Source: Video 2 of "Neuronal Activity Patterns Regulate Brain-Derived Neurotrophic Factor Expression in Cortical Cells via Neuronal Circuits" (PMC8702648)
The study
The authors culture slices of neonatal rodent cortex, stimulate them with drugs, electrical pulses or light, and follow the activity of a Bdnf promoter in single upper layer neurons with a luciferase reporter. Calcium imaging is used alongside.

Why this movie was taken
To check the electrical stimulation method. Cortical neurons (most likely rat) in an organotypic slice were sparsely electroporated with the calcium sensor GCaMP6f (grey levels; brighter when calcium rises). Platinum wire electrodes were inserted into the slice about 1 mm from the recorded cells. Slices for stimulation were about 2 weeks in culture, in picrotoxin (blocks inhibition) with raised calcium and magnesium (to reduce spontaneous firing); that this slice had the same medium is assumed. Single panel, 20x objective. The methods give 4 images per second; the playback rate and the stimulation pattern are not stated. The word "stim" in yellow marks stimulus points. Scale bar 100 µm.

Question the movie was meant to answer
How does the calcium signal in these neurons behave over time in relation to the electrical stimuli?

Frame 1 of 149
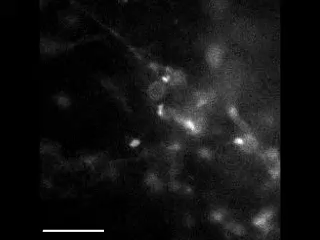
Cortical pyramidal-type neurons in this slice, a sparse subset of a dense and mostly unlabelled network, carry GCaMP6f, a calmodulin-based sensor that brightens when it binds calcium. At rest, pumps and exchangers hold cytosolic calcium near 100 nM; a spike opens voltage-gated channels, calcium enters, and the sensor brightens within a fraction of a second and dims more slowly as calcium is cleared. The electrodes lie about 1 mm away, so a pulse probably excites axons near the wires and reaches these cells through glutamatergic synapses, with picrotoxin removing the GABA-A inhibition that would normally contain the spread. The experiment asks whether each pulse makes these neurons fire.

No stimulus is marked yet, and the neurons appear to be near rest. Most somata are faint, one shows a dim cytoplasmic ring around a darker nucleus, as expected of a sensor largely kept out of the nucleus, and one long, thin process, probably a dendrite, is only just visible. A few compact spots are much brighter; they may be unhealthy, calcium-loaded or strongly expressing cells, or autofluorescent debris. A single frame cannot separate calcium level from sensor amount, so only change over time will identify the active cells.

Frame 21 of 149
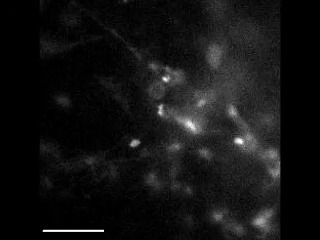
The network stays quiet: no labelled neuron shows a calcium rise above the frame-to-frame flicker, and no stimulus is marked. Every sixth frame of this file repeats the one before it, so at the 4 images per second of the methods this is about 4 s of baseline. Picrotoxin alone tends to push cortical slices into spontaneous, synchronous bursts, which would brighten many somata and dendrites together for a second or more. Their absence here fits the raised calcium and magnesium: the extra divalent ions screen membrane surface charge and raise spike threshold, and magnesium also blocks NMDA receptors. Still, 4 s is too short to rule out infrequent bursts, and isolated single spikes could pass unnoticed.

The compact bright spots hold steady too, so they are not firing transiently; a fixed source such as debris or chronically calcium-loaded cells remains likely. This flat baseline is the reference for judging responses to the pulses.

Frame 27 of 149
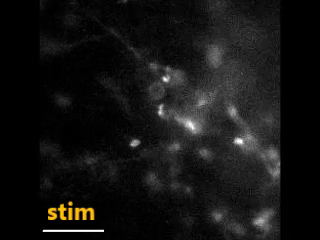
The neurons have not visibly answered the first marked stimulus. The mark appears at frame 25, yet through frame 27 the somata, the ring-shaped cell and the long thin process stay within their baseline flicker, so none shows a calcium rise that GCaMP6f can report.

Frame 26 only repeats frame 25, so a single new image has followed the mark, about 0.25 s at 4 images per second. That is still longer than a network burst needs: in disinhibited mouse cortical slices, evoked discharges travel at about 40 to 70 mm per second [PMC4773155], so 1 mm would take some tens of milliseconds, and GCaMP6f in other cortical neurons peaks within roughly a tenth of a second of a spike. The mark may precede the actual pulse, or the first pulses may evoke only subthreshold synaptic potentials, with raised divalent ions keeping the cells below threshold. Single spikes could also be lost: with a field about this wide, GCaMP6f missed most of them in mouse cortex [PMC8060029]. These frames cannot separate a delayed response from a failed one.

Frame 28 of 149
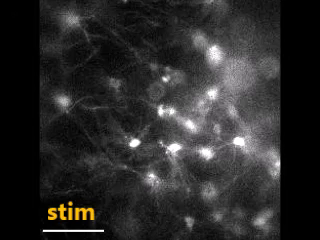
The network has now fired nearly as one: between two consecutive frames, most labelled somata brighten together and several dendrites light up, so calcium has entered cell bodies and processes within about 0.25 s at the methods' frame rate. Neurons invisible at rest appear, and the diffuse glow probably comes from active cells and neurites out of focus. Such a step suggests a synchronous burst: stimulated axons excite some cells, and recurrent glutamatergic synapses, unopposed by GABA-A inhibition, recruit the rest. Back-propagating spikes opening voltage-gated channels, with some NMDA-receptor entry, probably load the dendrites. Any order of recruitment among the cells that light up in this step is too fast to resolve.

Two compact bright spots brighten further and reveal processes, so they are responsive neurons, not debris as I suggested. The ring-shaped cell and its pale neighbour change little; they may be unhealthy or not recruited.

The response comes three frames after the mark appeared, about 0.5 s once the repeated frame is discounted, so the earlier silence was a delay, perhaps an early label or summation across pulses. One event cannot exclude a coincidental spontaneous burst.

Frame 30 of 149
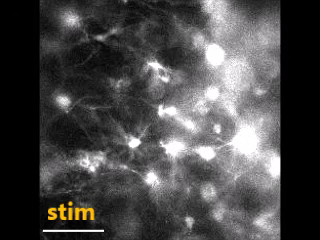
The burst is still growing and drawing in more cells. The left-hand somata and the small bottom cell gain calcium at both steps, while the large right-hand soma and the out-of-focus glow jump most by frame 30, several reaching the display's limit. A single spike's GCaMP6f signal would normally peak within one frame, so calcium is probably still entering through repeated spikes, driven by further pulses or by recurrent excitation without GABA-A inhibition.

Recruitment is staged. At frame 30, about 0.5 s after the leaders, a cell with a thick process beside the ring-shaped cell and a bushy cluster near the lower-left dendrite switch on, and so does a short piece of a forked process at upper left, while the rest of that process is still dim. The lower-right cluster also starts to rise. The bushy cluster's texture suggests tangled neurites or perhaps an astrocyte, which would respond later to glutamate, but its identity is a guess. The fringe of fine haze now appearing around the thick-process cell would also suit a glial cell, although glare from a bright neuron could look similar.

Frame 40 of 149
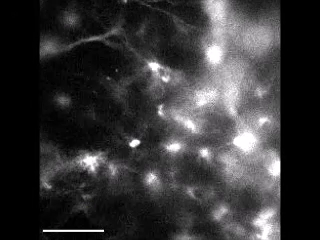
The neurons are recovering while a second, slower group of cells reaches its peak. The left-hand soma, the small bottom cell and a small cell on the right begin to dim as early as frames 31 to 33; the bottom cell keeps only about a quarter of its rise by frame 40, and fine dendrites fade before their somata, as their high surface-to-volume ratio favours rapid calcium extrusion. This starts while the mark is still on (it is gone by frame 40, after about 3 s), so firing probably weakened early, perhaps through synaptic depression or potassium currents, or the pulses ended before the label.

The bushy cluster instead brightens to frame 33 and stays bright, while a clump beside it peaks with it and fades faster. The forked process fills progressively: its forked end is bright by frame 30, but the part about 50 µm away only follows at frames 31 to 33, roughly 0.25 to 0.5 s later. A back-propagating spike would load a dendrite within milliseconds, so this slow spread, with the delay and bushy shape, favours astrocytes. In astrocytes, glutamate or other transmitters can release stored calcium through IP3 receptors. No glial marker confirms this, and late-firing neurons remain possible.

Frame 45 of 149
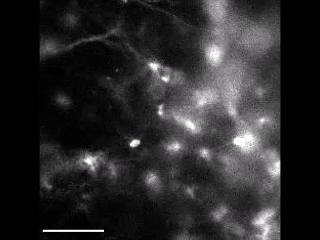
The network is clearing its calcium load without firing again. Across frames 40 to 45 every responding soma dims gradually, and none rebrightens, so there is no sign of another synchronous burst despite blocked inhibition. The bright upper-right soma falls back to about the display's limit, and the diffuse glow from out-of-focus cells sinks with it. At 4 images per second this is about 1 s. GCaMP6f decays within a few hundred milliseconds after single spikes in other cortical neurons, so this slow tail probably reflects a large load that pumps, exchangers and mitochondria are still handling, although weak residual firing could add to it.

The compact mid-left cell is clearing too: only its core stays at the display's limit, and that core shrinks. The bushy cluster and its neighbouring clump now dim as well. The cluster keeps over half of its rise while the left-hand somata keep less than a fifth, so it recovers more slowly than they do, but about as fast as some brighter central neurons. Astrocyte calcium signals often last many seconds, so this recovery neither secures nor excludes the astrocyte reading.

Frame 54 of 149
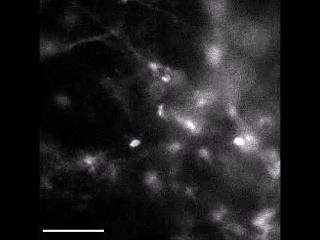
The neurons keep clearing calcium with no new burst or marked stimulus, and the decline is gradual and shared. Upper-right somata, fine dendrites and the diffuse out-of-focus glow all dim across the nine frames, about 2 s at the methods' rate. Flat signal before the burst argues against bleaching as the main cause. A tail lasting several seconds suggests that extrusion pumps are working through a large load, perhaps prolonged by mitochondria slowly handing calcium back, though low-rate firing could also sustain it.

The large soma on the right drops below the display's limit and separates from a compact spot beside it, which stays saturated; the compact mid-left cell has just come off that limit. A smaller cell above the large soma fades to a cytoplasmic ring around a dark nucleus, as expected when a nucleus-excluded sensor returns toward rest.

The bushy cluster also keeps dimming, to about a third of its rise, within the range of the neurons, so its recovery does not identify it. The lower-right cluster and the elongated central cell remain relatively bright, so recovery is uneven; differences in load, buffering or sensor amount could explain this.

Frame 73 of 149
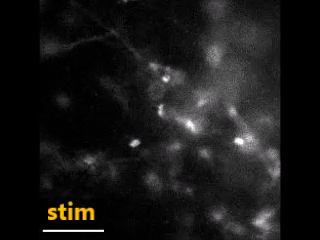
The neurons have cleared most of their first calcium load when the second stimulus is marked, and they have not yet answered it. Between frames 54 and 70 the bushy cluster, its neighbouring clump, the right-hand somata and the out-of-focus glow dim by small steps that become hard to see toward the end. The mark is absent at frame 70 and present at 73, yet no soma or dendrite brightens. The first response also lagged its mark by about 0.5 s, so this silence does not mean failure.

No frame since the first burst shows another synchronous rise, roughly 9 s at the methods' rate. That quiet makes a coincidental spontaneous burst less likely as the explanation for the first response, though a repeat is the real test.

Recovery differs between cells. The two left-hand somata are back at their resting brightness, while the upper-right and large right-hand somata, the thick-process cell and especially the bushy cluster, at about twice its first level, remain brighter, probably with residual calcium. The second response would therefore start from a raised baseline in part of the network, with synapses that may have largely recovered from depression.

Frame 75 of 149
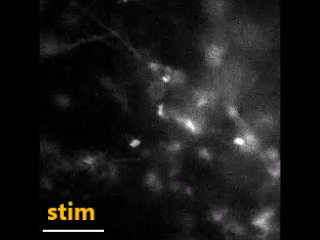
The neurons still have not answered the second marked stimulus: from frame 73 to 75 no soma, dendrite or cluster brightens, and the out-of-focus glow continues its very slow decline, as expected while the last of the first calcium load is cleared.

Frame 74 repeats frame 73, so only one new image has followed the first marked one, about 0.25 s if the movie keeps 4 images per second. The first burst came two new images after its mark, so this silence still fits a repeat of that delay. Such a lag is longer than axonal conduction and a few synapses need. It would suit a label that leads the pulses, or early pulses that stay subthreshold until excitation builds up. Most somata sit below the display's limit, so a burst like the first would be seen despite residual calcium. If the silence lasts much longer, failure or lingering refractoriness after the first burst becomes more likely.

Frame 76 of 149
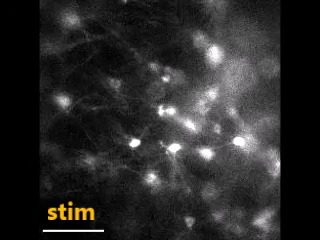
The network has fired a second synchronous burst, within a single frame interval. Somata on both sides brighten together, including left-hand cells and the small bottom cell that took part before, and fine dendrites appear around several of them. Calcium has therefore entered cell bodies and processes within about 0.25 s at the methods' rate, again most likely through spikes spread by recurrent glutamatergic synapses.

The rise comes three frames, about 0.5 s, after the mark appeared, exactly matching the first delay. This repeat makes coincidental spontaneous bursting unlikely and removes the concern about refractoriness, though it cannot tell an early label from slow build-up across pulses. The compact spot beside the large right soma swells and shows a thin process, so it is probably a live neuron.

The bushy cluster, the forked upper-left process, the lower-right cluster and the ring-shaped cell do not clearly join in. Most of these lagged last time too, suggesting a distinct slow group, perhaps astrocytes after all.

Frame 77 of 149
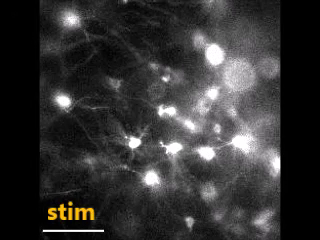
The second burst is deepening: one frame after onset, calcium is still rising in the somata that led it. Both left-hand somata, the lower central cell and several on the right brighten again, many to the display's limit, so these neurons are probably firing repeatedly rather than once. Both left-hand somata already exceed their highest level in the first burst, so they carry a larger load this time, probably from more spikes or stronger synaptic drive.

Calcium now stands out along thin neurites too: branches near both left-hand somata, a process on the right-hand soma and an isolated strand at lower left. Back-propagating spikes opening voltage-gated channels could explain this, though image compression may have softened them at frame 76. The compact mid-left cell, whose saturated soma hides changes, shows brighter dendrites, so it is probably firing. Part of the right-side glow resolves into broad discs, probably active cells out of focus.

The lower-right cluster and the thick-process cell stay flat, arguing against brighter illumination and showing that the slow group still lags.

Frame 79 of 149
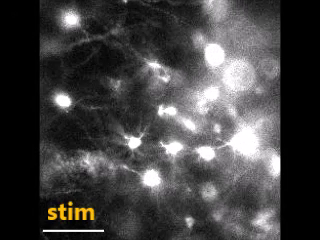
The burst has spread to the slower group, and several leading cells are still gaining calcium. The right-hand soma brightens at both steps until its glare hides its outline, and its neighbours and the out-of-focus glow rise too. The bushy cluster brightens faintly by frame 78 and clearly by frame 79, when the thick-process cell beside the ring-shaped cell and the forked upper-left process also light up. So these cells respond after all, two to three frames after onset, much as in the first burst.

A repeated lag suggests a property of these cells, such as weaker input, a higher threshold or glial signalling. The forked end again brightens before the far part of the process, which is still dim. A thin link seems to join the fork to the thick-process cell, but a fine process already visible at rest crosses there, so they need not be one cell. Length alone would not decide: astrocytes in rat hippocampal slice cultures also had extended processes [PMC4397926].

Meanwhile, fine neurites near the left-hand soma have stopped gaining, so calcium clearance probably already balances entry there, while the saturated somata could hide any decline.

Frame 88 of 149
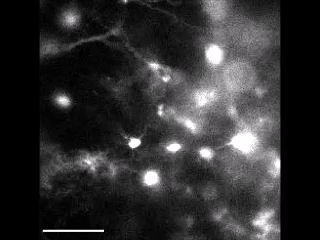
The second burst now runs down much as the first did: the leading neurons clear calcium while the slow group peaks and lingers. The bushy cluster, the lower-right cluster and the cell with the forked process keep brightening to about frames 81 to 83, roughly 1.25 s after onset at the methods' rate. So the lower-right cluster, flat at frame 77, was late rather than unresponsive. These late peaks are lower than in the first burst, about two thirds of the earlier rise in the bushy and lower-right clusters, although the left-hand somata responded more strongly. Bleaching would not spare those somata, so the slow signal has probably weakened, perhaps through depressed input or partly emptied calcium stores.

By frame 82 the upper-left soma is already dimming, and by frame 88 the small bottom cell and fine dendrites have largely faded. The mark persists through frame 87, so firing again probably weakened before the label ended, through depression, potassium currents or pulses that stopped earlier.

The forked process stays bright while finer dendrites fade, perhaps because its thickness slows clearance or its calcium is released more slowly. The bushy cluster keeps about two thirds of its rise, so its identity remains open.

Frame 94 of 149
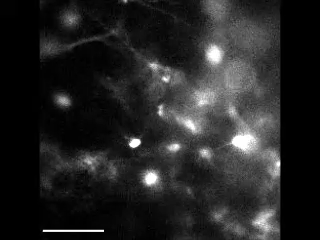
The neurons are clearing the second calcium load much as they cleared the first, with no renewed burst over these six frames, a little over 1 s at the methods' rate. The left-hand somata, the two small central cells and the large right-hand soma dim steadily, and the out-of-focus glow sinks with them. Most of this decline runs smoothly after the mark ends, as expected if pumps and exchangers are removing a load left by firing that had already weakened.

The compact mid-left cell and the lower central soma are the exceptions and stay at or near the display's limit. The compact cell's fine dendrites fade almost completely and its saturated core shrinks slightly, so its soma is recovering, but slowly. As glare recedes from the right-hand soma, a thick process, probably a dendrite, stands out above it.

The forked process and the bushy cluster now dim too, the cluster clearly, so it again recovers within the range of the neurons and its timing does not identify it. The lower-right cluster and elongated central cell change least, repeating the uneven recovery seen after the first burst.

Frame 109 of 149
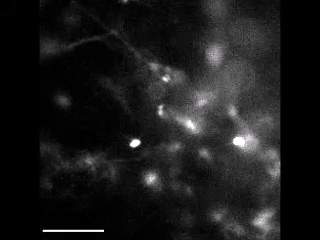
The neurons are returning toward rest after the second burst, with no new stimulus mark and no soma rebrightening across about 3 s at the methods' rate. The upper-right soma falls well below the display's limit, the upper-left soma almost disappears, and the out-of-focus glow thins. The steps are larger early and smaller later, as expected when extrusion slows as calcium nears its resting level. Bleaching would dim all cells by a similar fraction, but the elongated central cell barely changes.

The round lower central soma is slower than it was: it loses half its rise about 7 s after this onset, against about 3 s after the first. The compact mid-left cell also stays brighter than at the same stage before. Both probably took a larger load or are extruding it less well, although saturation hides how large their peaks were.

The large right soma again separates from the compact spot beside it. That spot stays saturated, yet its thin process fades away, so this cell is probably recovering too. The forked process and the bushy cluster decline more slowly than the left-hand somata, and the lower-right cluster dims only a little. This timing alone cannot distinguish neurons from glia.

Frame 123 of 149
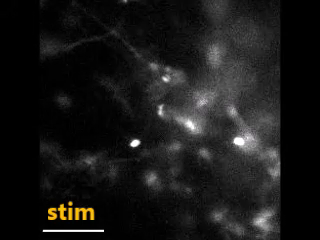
Most neurons have come close to finishing their calcium clearance, and the third marked stimulus has not yet drawn a response. Over about 2.75 s at the methods' rate, the lower central and upper-right somata, the small left-hand soma and the out-of-focus glow fade by small steps, and the bushy cluster dims only slightly. Two cells have not reset: the compact mid-left cell dims but its core is still at the display's limit, far above its level before the second mark, and the round lower central soma is also brighter than it was then. They would meet the third stimulus with residual calcium.

The mark appears between frames 118 and 123, yet no soma or dendrite brightens by frame 123, which is still within the delay of about 0.5 s seen before both bursts. The three marks are 48 frames apart, 10 s at the methods' rate, and no frame between bursts shows a spontaneous one. The network therefore seems to stay silent unless driven, probably because the raised divalent ions hold down excitability despite blocked inhibition. That spacing let the synapses recover enough for the second burst, so a third is plausible.

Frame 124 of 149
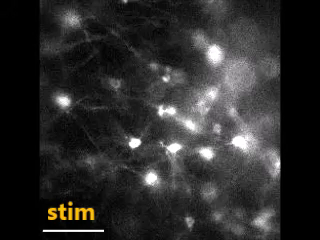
The network has fired a third synchronous burst, again within one frame interval. The upper-left, left-hand and lower central somata, the upper-right cells and the small bottom cell brighten together, so largely the same leading neurons are recruited each time. The compact mid-left cell and the spot beside the large right soma widen and show thin processes, so both still respond even though their cores were already saturated just before this burst.

Burst onsets fall at frames 28, 76 and 124, exactly 48 frames apart, and each follows its mark by three frames. Without the repeated frames that spacing is 40 images, a round 10 s at 4 images per second, which supports both that rate and a timed stimulator. That regularity, to within about 0.25 s, strongly supports stimulus-driven firing. It modestly favours a label leading the pulses, since a slow synaptic build-up might be expected to vary, though coarse sampling could hide this.

The bushy cluster, forked process and lower-right cluster have not clearly brightened, as at the second onset. Their repeated absence from the first step suggests a stable recruitment order, probably set by input strength, threshold or cell type.

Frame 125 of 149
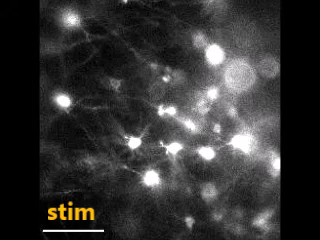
The third burst is deepening: one frame after onset, the leading neurons are still gaining calcium, so they are probably firing repeatedly rather than once. The large right-hand soma brightens most, merging with the spot beside it at the display's limit, and a thin process extends from it toward the neighbouring soma. That neighbour, the lower central somata and the small upper-right cell brighten too, and short dendrites stand out around the central cells, probably loaded by back-propagating spikes. The isolated lower-left strand also lights up, as it did one frame into the second burst. The broad discs sharpen and brighten, supporting active somata out of focus, although compression may have blurred them a frame earlier.

The bushy cluster, lower-right cluster and forked process stay nearly flat, so the slow group is lagging again and brighter illumination is unlikely. This early rise resembles the second burst more than the first, which grew only slightly at this stage. Earlier activity may have primed the network, but three coarsely sampled bursts cannot establish that.

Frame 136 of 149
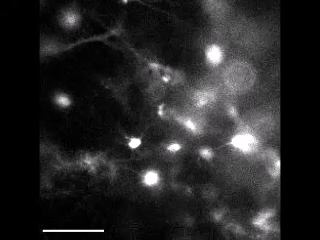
The third burst runs its course as the first two did: the slow group joins, then the leading neurons clear their calcium. By frame 127, two to three frames after onset, the bushy cluster and the forked process with its thick-process cell have brightened sharply, and the far part of the forked process follows a step later. The same cells have lagged in all three bursts, so the delay is a stable property, probably set by input strength, threshold or cell type.

Some small cells dim from frames 126 to 127 and the left-hand somata from about 129, with the mark still on through 135, so firing again probably weakens before the label ends. Several small somata nearly vanish and fine dendrites fade by frame 136, while larger somata stay bright, as expected when small volumes clear fastest.

The bushy cluster peaks at about frames 129 to 130, roughly 1 s after onset as in the earlier bursts, but its rise is now only about half of the first; the clump and lower-right cluster have shrunk further. The left-hand somata respond about as strongly as in the second burst, so the slow group is fading rather than the whole network. Depressed input or incompletely refilled calcium stores could explain this.

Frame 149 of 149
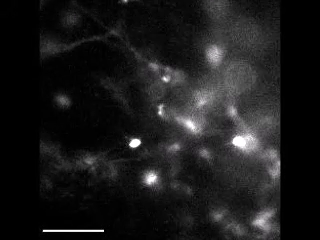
The neurons are clearing the third calcium load with no further burst or mark, so most of this cycle matches the first two. Over 13 frames, about 3 s at the methods' rate, the upper-left soma almost disappears, the small central cell fades, and the upper-right soma falls below the display's limit by about frame 143. The large right soma separates again from its saturated neighbour. The forked process and the bushy cluster dim more gently, as expected if clearance is finishing in late-recruited structures.

The round lower central soma and the compact mid-left cell remain bright. The lower central soma stands at about the level it had at the same time after the second burst, and at about twice the level it had after the first, so its slower recovery has persisted without clearly worsening. The elongated central cell and lower-right cluster hardly change. For the elongated cell, steady brightness may reflect a high resting signal rather than the slow recovery I suggested.

Overall, all three marks were followed by a network burst, with none seen between them, so the stimulation probably drives these cells reliably. Without synaptic blockers, the movie cannot separate direct excitation from recurrent recruitment, and calcium had not fully returned to baseline when it ended.

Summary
Cortical neurons at rest keep cytosolic calcium low; spikes let it in through voltage-gated channels, and pumps and exchangers then remove it. GCaMP6f followed this cycle three times. Every sixth frame of the file repeats the one before it, so 149 frames hold 124 images, about 31 s at the methods' 4 images per second.

The neurons stayed quiet for about 5.5 s, including the first 0.5 s of the first mark. At frame 28 (5.5 s) many somata and dendrites brightened within one frame, and the same leading cells fired together again at frames 76 (15.5 s) and 124 (25.5 s). Calcium kept rising for roughly 0.5 s or more, so these cells probably fired repeatedly, with recurrent glutamatergic excitation likely spreading activity while picrotoxin blocked inhibition. A second group, including the bushy cluster and the forked process, joined about 0.5 to 0.75 s later, and more weakly with each burst. Fine dendrites and small somata cleared fastest. Larger and late-recruited structures took several seconds.

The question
The calcium signal rises abruptly about 0.5 s after each of the three stimulus marks, keeps growing for several frames, begins to fall while the mark (about 3 s long) is still shown, and decays over seconds. Baseline frames 1 to 27, the onsets at 28, 76 and 124, and recovery by 75, 123 and 149 show this. No burst was seen between responses, and onsets lie exactly 48 frames (40 images, 10 s) apart, so stimulation very probably drives them.

The movie answers the question clearly for reliable following, but only partly for timing and mechanism. The pulse times within the label are unknown, saturation hides some peaks, and spike numbers and direct versus synaptic excitation cannot be separated.

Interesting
Late recruitment repeats, and it fades. The bushy cluster, lower-right cluster and forked process lag the leading cells in every burst, and in the two clusters the rise falls to about two thirds and then half or less of the first, while the left-hand somata respond more strongly after the first burst, which argues against bleaching. Calcium also reaches the far part of the forked process, about 50 µm from the fork, 0.25 to 0.5 s late, too slow for a back-propagating spike. Astrocytes releasing stored calcium would fit, although sensory-evoked astrocyte responses in mouse cortex were delayed by several seconds [PMC7378834]; electroporated GCaMP6f can work in astrocytes of rat slices [PMC4397926]. Late-firing neurons with depressing input remain possible. I am confident of the lag and the decline, less of the spread, and not of the cell types. Faster imaging with glutamate receptor blockers or store depletion, then glial and neuronal staining, would test this.

Two cells do not reset fully. Just before each response the compact mid-left cell and the round lower central soma are brighter than before the previous one, while the left-hand somata return to rest. The lower central soma lost half its rise in about 3 s after the first burst but 7 s after the second. A larger load, slow extrusion, early damage or continued firing could explain this; no field drift was measurable, but saturation hides the peaks. Longer recording with a ratiometric sensor, patch recording and a viability dye would help.

Calcium starts to fall before the label ends in all three bursts. Firing may be limited by synaptic depression or potassium currents, but the pulses may simply have stopped. The decline is clear; its cause is a guess. Logged pulse times and whole-cell recording during longer trains would decide.

